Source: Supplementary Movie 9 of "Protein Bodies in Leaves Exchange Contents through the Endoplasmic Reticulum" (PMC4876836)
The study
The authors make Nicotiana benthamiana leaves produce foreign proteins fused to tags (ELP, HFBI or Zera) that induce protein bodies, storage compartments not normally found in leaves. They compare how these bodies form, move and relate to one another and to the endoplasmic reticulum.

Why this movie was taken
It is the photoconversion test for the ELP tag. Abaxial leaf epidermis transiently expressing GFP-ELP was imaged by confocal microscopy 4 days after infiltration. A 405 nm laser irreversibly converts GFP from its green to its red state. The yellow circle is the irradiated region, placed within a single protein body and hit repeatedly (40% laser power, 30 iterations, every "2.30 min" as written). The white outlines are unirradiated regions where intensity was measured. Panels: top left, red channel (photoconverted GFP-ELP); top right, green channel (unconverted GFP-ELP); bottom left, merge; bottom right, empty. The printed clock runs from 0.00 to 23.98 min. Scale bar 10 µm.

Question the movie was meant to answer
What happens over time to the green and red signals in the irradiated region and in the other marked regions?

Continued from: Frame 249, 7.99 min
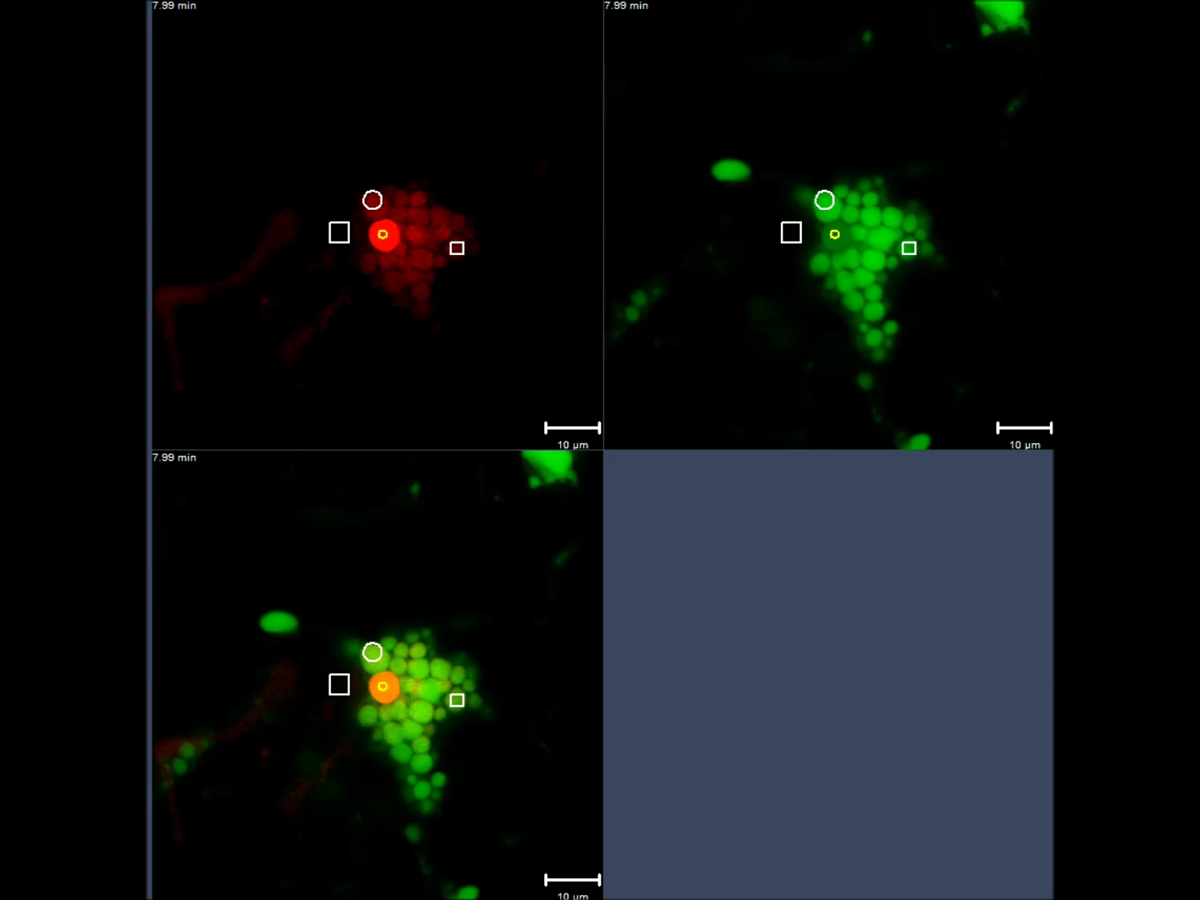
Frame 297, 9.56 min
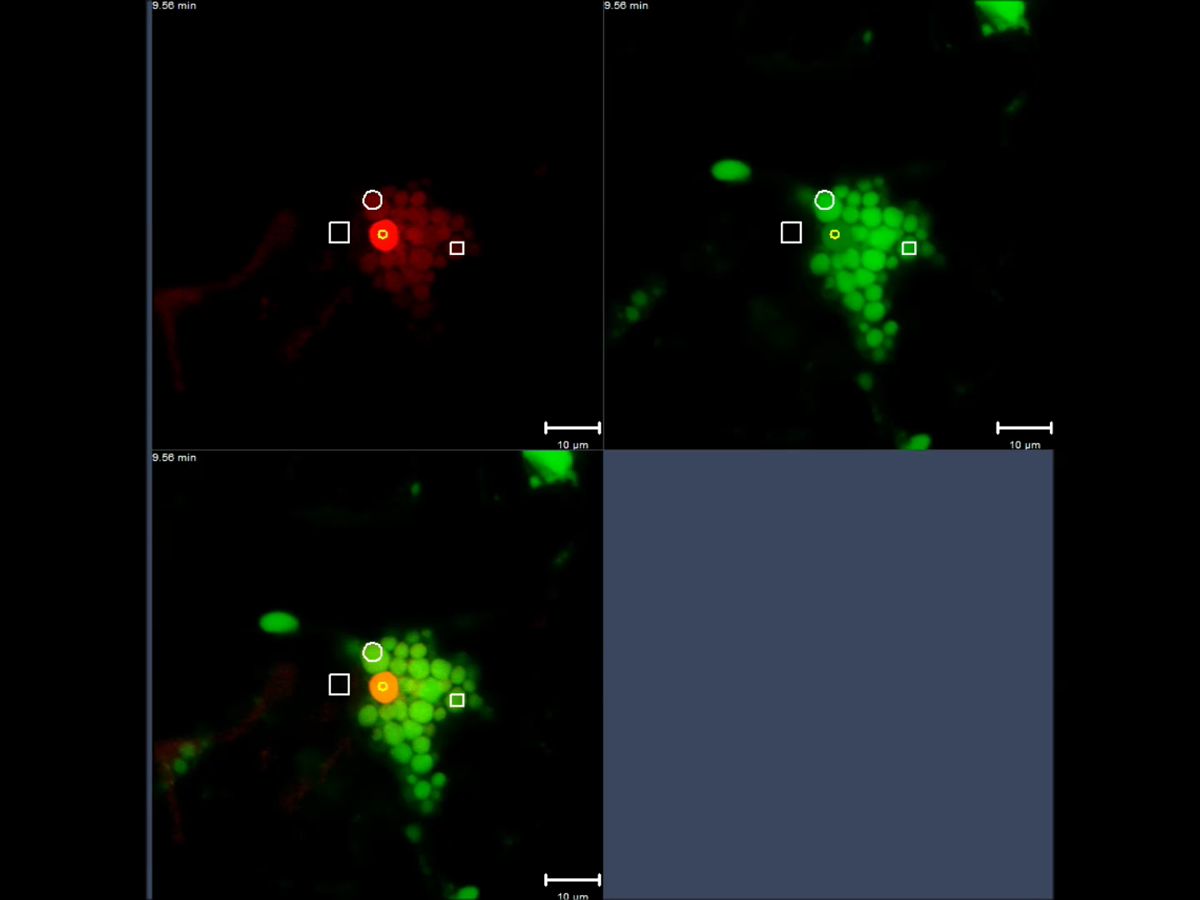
The cluster's protein bodies stop gaining converted GFP-ELP soon after the fourth treatment, while the irradiated body slowly regains unconverted protein. From about 8.4 min the surrounding bodies, including the marked neighbour, fade by roughly a tenth to a fifth by 9.56 min, although their unconverted signal holds steady. Bleaching of the converted form during imaging probably explains much of this; one stretch of the wall-like background also dims, so slight focal drift may add to it.

The target's unconverted signal climbs by about a tenth through the pause, evenly across the body, but remains far below that of its neighbours. In earlier work most GFP-ELP fluorescence returned to bleached bodies within about 5 min [PMC3224952], so a slow inflow through ER would be expected. Return from a dark state could contribute. The target's converted signal is at the display limit and would hide an equal outflow.

The neighbours' step was brief, and they show no further net gain while the target is still much richer. Either transfer is mostly confined to the moments around irradiation, or a slower supply is offset by bleaching. No body visibly moves or fuses.

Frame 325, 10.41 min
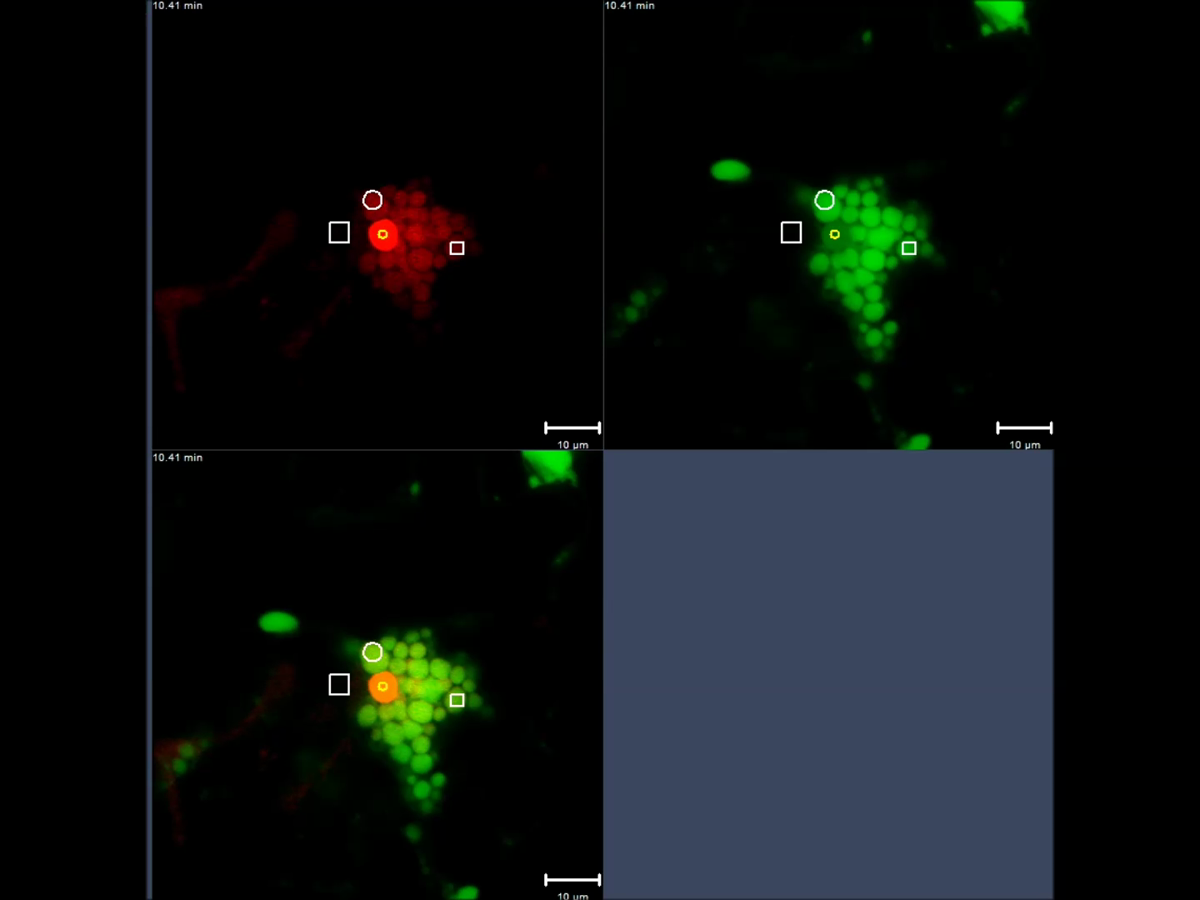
The surrounding protein bodies gain another step of converted GFP-ELP, promptly after the fifth treatment. They are steady or fading slightly to clock 10.16 min, when a mark beside the clock probably flags the laser. Their converted signal rises at 10.29 min, the next image, and reaches its highest level yet by 10.41 min, most strongly in the bodies beside and beyond the target. The wall-like background does not rise, and the oval body and cluster tip show no clear step.

The irradiated body's unconverted signal had recovered slightly by 10.16 min and now falls to its lowest so far, a little over half of its starting level. Its converted signal remains at the display limit, which would hide any loss to neighbours. The unconverted signal of the whole cluster dips briefly in the same first image, so some stray 405 nm light probably reaches it again.

A step that starts at once and ends within about 15 seconds fits conversion in place by stray light. Fast transfer through ER shared by part of the cluster would look the same at this sampling, and the fluid interior of the target would allow it.

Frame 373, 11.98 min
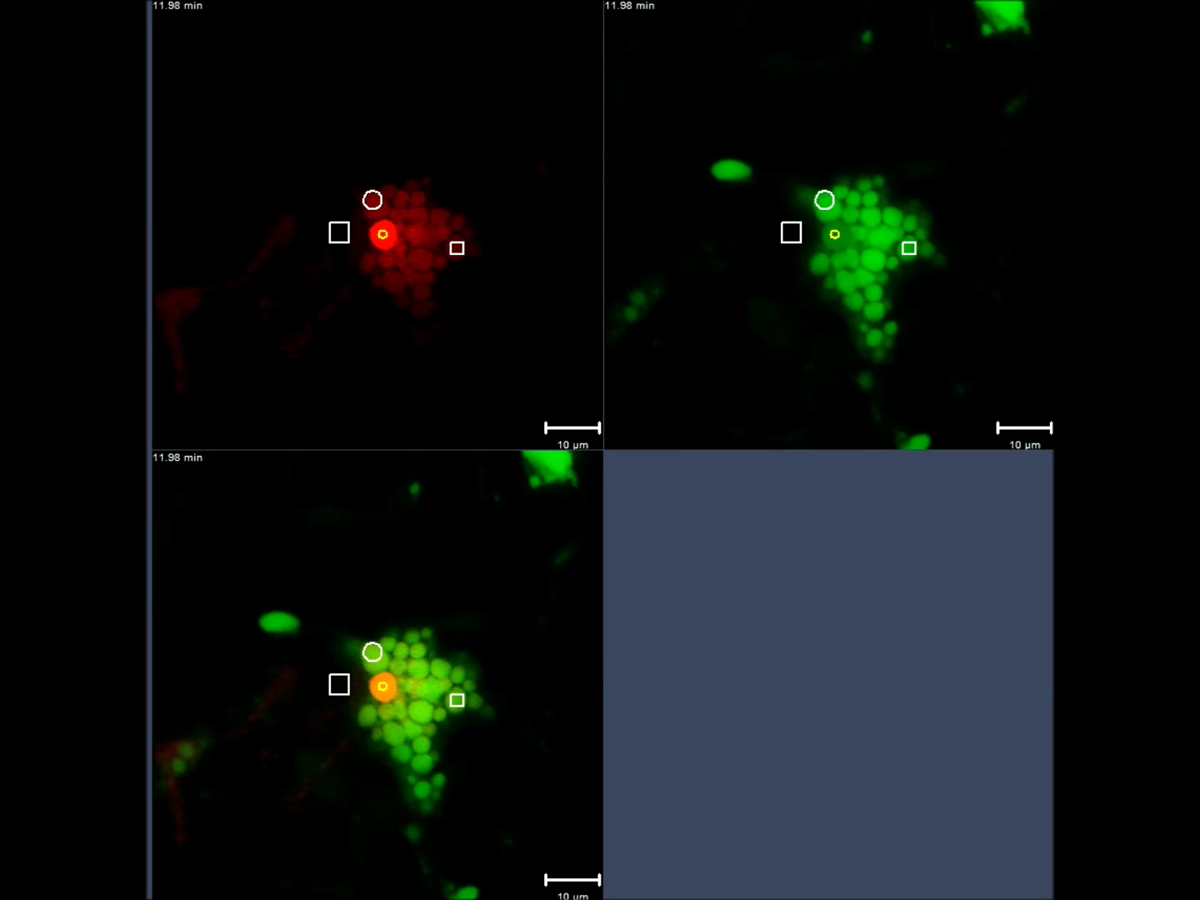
The irradiated body takes up a clear share of unconverted GFP-ELP during this pause, while its neighbours slowly lose converted signal. The target's unconverted signal climbs steadily and evenly by about 15% from clock 10.41 to 11.98 min, although it remains far below its neighbours'. Inflow through connected ER would do this, as would molecules leaving a dark state, but a rise lasting more than a minute fits inflow better. The converted signal is still at the display limit, so an equal outflow would be invisible.

The surrounding bodies hold steady to about 11.1 min and then fade by roughly a tenth to a fifth overall. Their unconverted signal does not fall with it, so bleaching of the converted form probably accounts for much of the fading. Slow arrival from the target balanced by bleaching therefore remains possible.

One stretch of the wall-like background dims while another brightens, so the focal plane is probably shifting slowly and small changes should be read with care. The bodies remain separate and in place side by side, so fusion is not sharing their contents.

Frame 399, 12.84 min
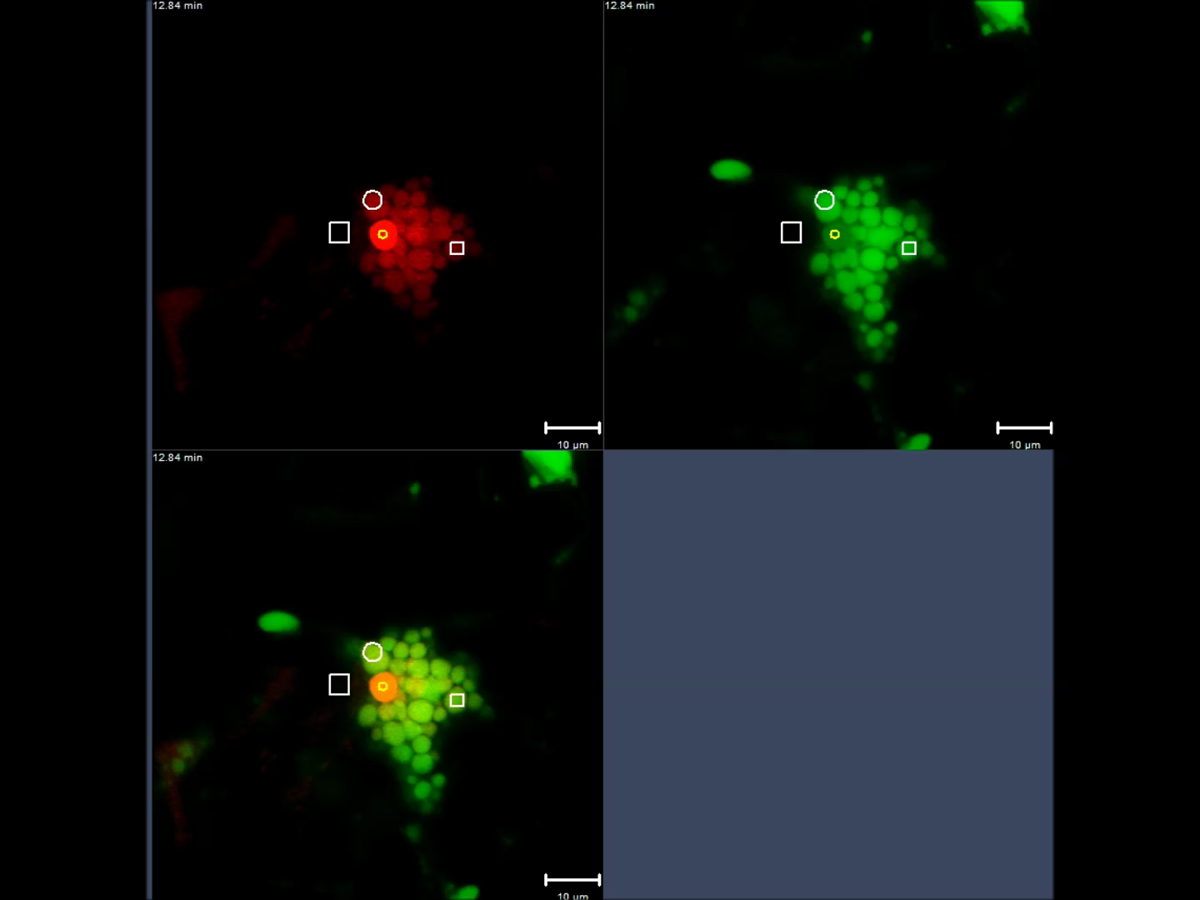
The protein bodies around the target gain a sixth step of converted GFP-ELP. They are flat or fading slightly until clock 12.59 min, when a mark beside the clock probably flags the laser. They are clearly brighter at 12.72 min, the next image, and reach the new level by 12.84 min, while the wall-like background does not rise. The target's unconverted signal, which had partly recovered to 12.59 min, drops again at once, so the protein that re-entered or recovered there was convertible. Its converted signal is still too bright to show a loss.

The central bodies beyond the target gain most. They are also rich in unconverted GFP-ELP, so more protein to convert in place could explain this as well as easier entry through shared ER. The oval body again shows no gain, and the cluster tip remains barely detectable.

The pattern now repeats closely: a prompt step, a brief dip of unconverted signal throughout the cluster, then a plateau. Stray light during irradiation and rapid transfer both fit that timing.

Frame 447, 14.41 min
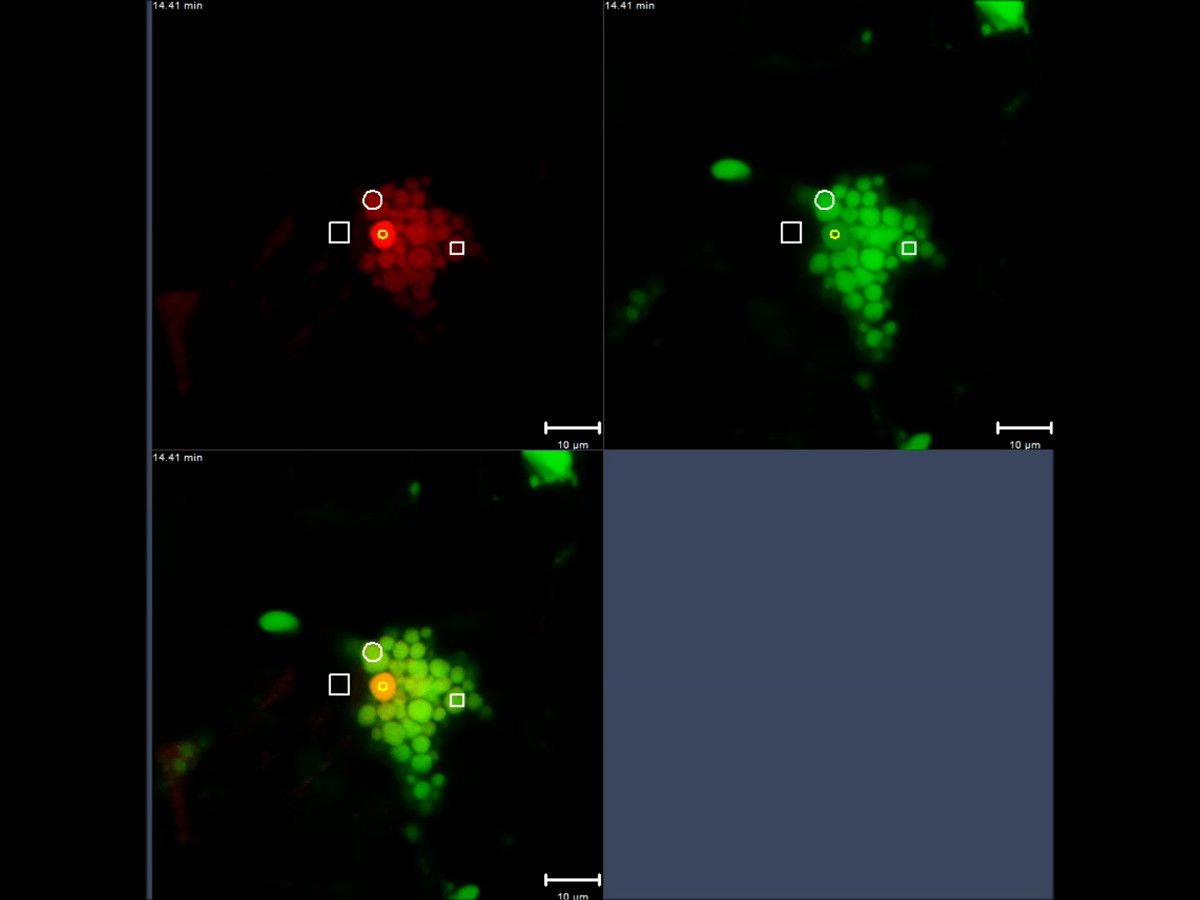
The irradiated body shifts back toward unconverted GFP-ELP through this pause, while the surrounding bodies stop gaining after their sixth step. The target's unconverted signal climbs by about a fifth, evenly, although it stays well below its neighbours'. Inflow through connected ER would do this, perhaps helped by GFP leaving a dark state.

The neighbours' converted signal holds to about clock 13.1 min, then drifts down by about a tenth by 14.41 min, both beside the target and at the cluster's far side, while most keep their unconverted signal. Bleaching of the converted form probably explains much of this, and could hide a small gain from the target.

The focal plane is now clearly a factor. The target's visible cross-section narrows from about 5.4 to 4.7 µm, the marked body at the far edge comes further into focus, and one wall-like stretch fades. Part of the target's recovery could therefore be light from unconverted protein in bodies above or below it. The bodies keep their side-by-side positions and none visibly fuses.

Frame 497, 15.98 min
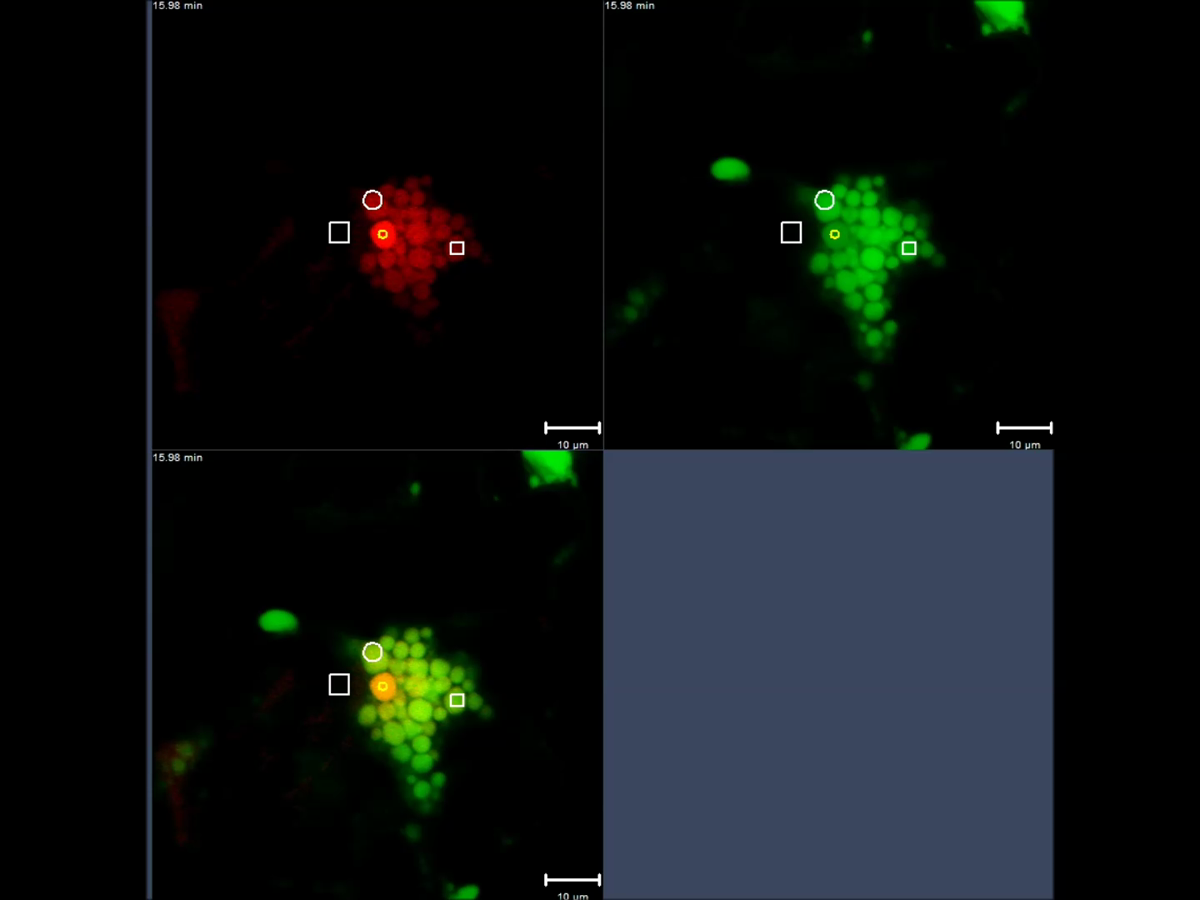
The protein bodies around the target gain a seventh step of converted GFP-ELP, promptly after the laser. They fade slightly to clock 15.01 min, when a mark beside the clock probably flags the treatment, are clearly brighter at 15.14 min and reach the new level by 15.26 min. They then hold or dim slightly, while the wall-like background shows no matching step. The target's converted signal, which had slipped just below the display limit before the treatment, is driven back to it.

Bodies near the cluster tip, roughly 20 µm away, hold plenty of unconverted GFP-ELP yet remain barely converted, so protein content alone does not set the gain; nearness to the target, by light spread or ER route, matters too.

The separate oval body, about 23 µm from the target, now carries a just-detectable converted signal. It creeps up without a step at the laser, whereas an equally bright group much farther away stays blank. A slow arrival through ER fits this better than stray light, but the signal is very faint and the focal plane is drifting. The target stays richest, so exchange is far from evening the bodies out.

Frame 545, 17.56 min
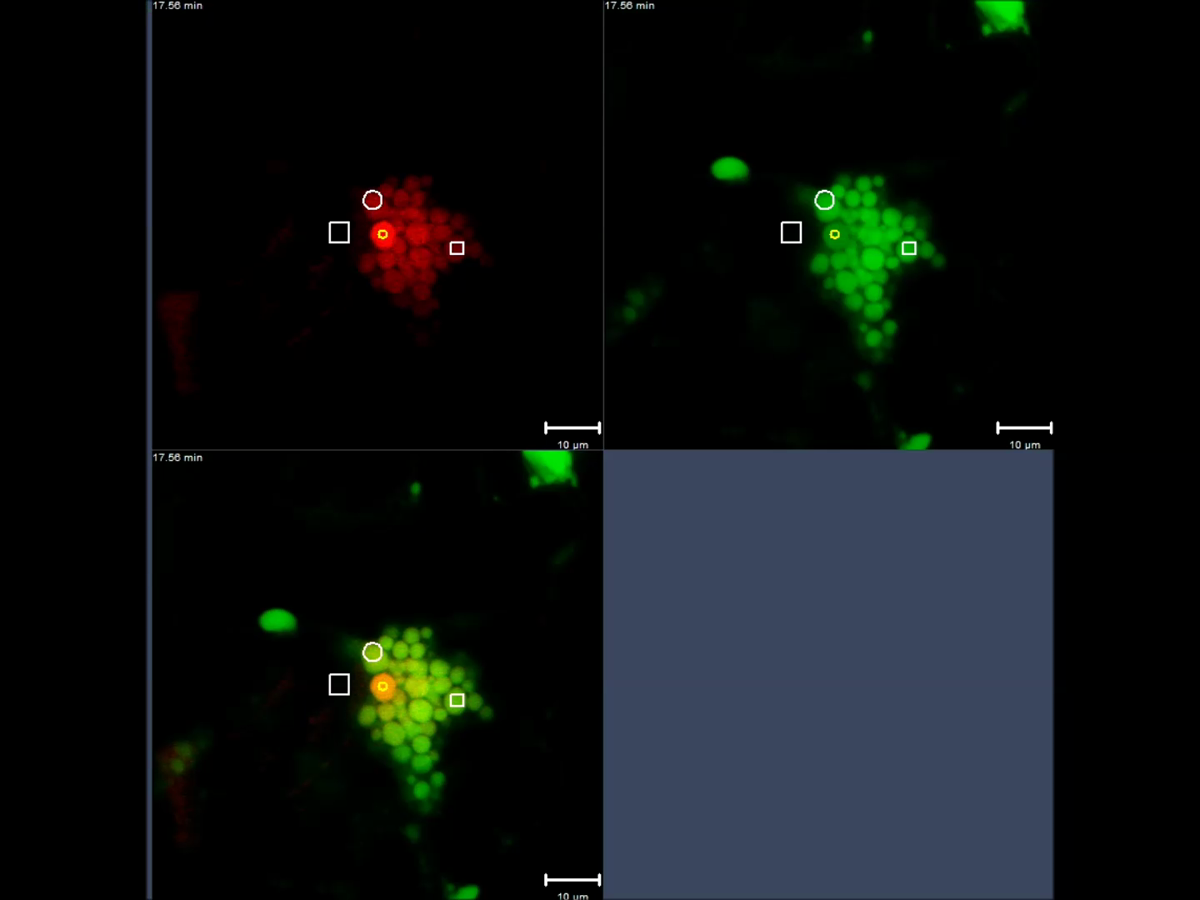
The irradiated body loses converted GFP-ELP faster than its neighbours through this pause, then regains it in an eighth treatment. From clock 15.98 to 17.43 min its converted signal comes off the display limit and falls by about a third, while the surrounding bodies fade by about a sixth. Its unconverted signal rises over the same time, by roughly a tenth. Loss of one form with gain of the other is what two-way exchange through ER would give, and bleaching alone should dim target and neighbours by similar fractions. Slow focal drift away from the target could mimic part of it, because its visible cross-section is also smaller than at the start.

A mark beside the clock at 17.43 min probably flags the laser. At 17.56 min, the next image, the target's converted signal jumps and its unconverted signal falls, and the neighbours step up together with it. The unconverted signal of the whole cluster is also lower in this image, as in the first image after every earlier treatment, so this is probably a brief dark state and not lasting conversion of the neighbours. Stray light clearly reaches them, but some or most of their converted protein may still arrive from the target.

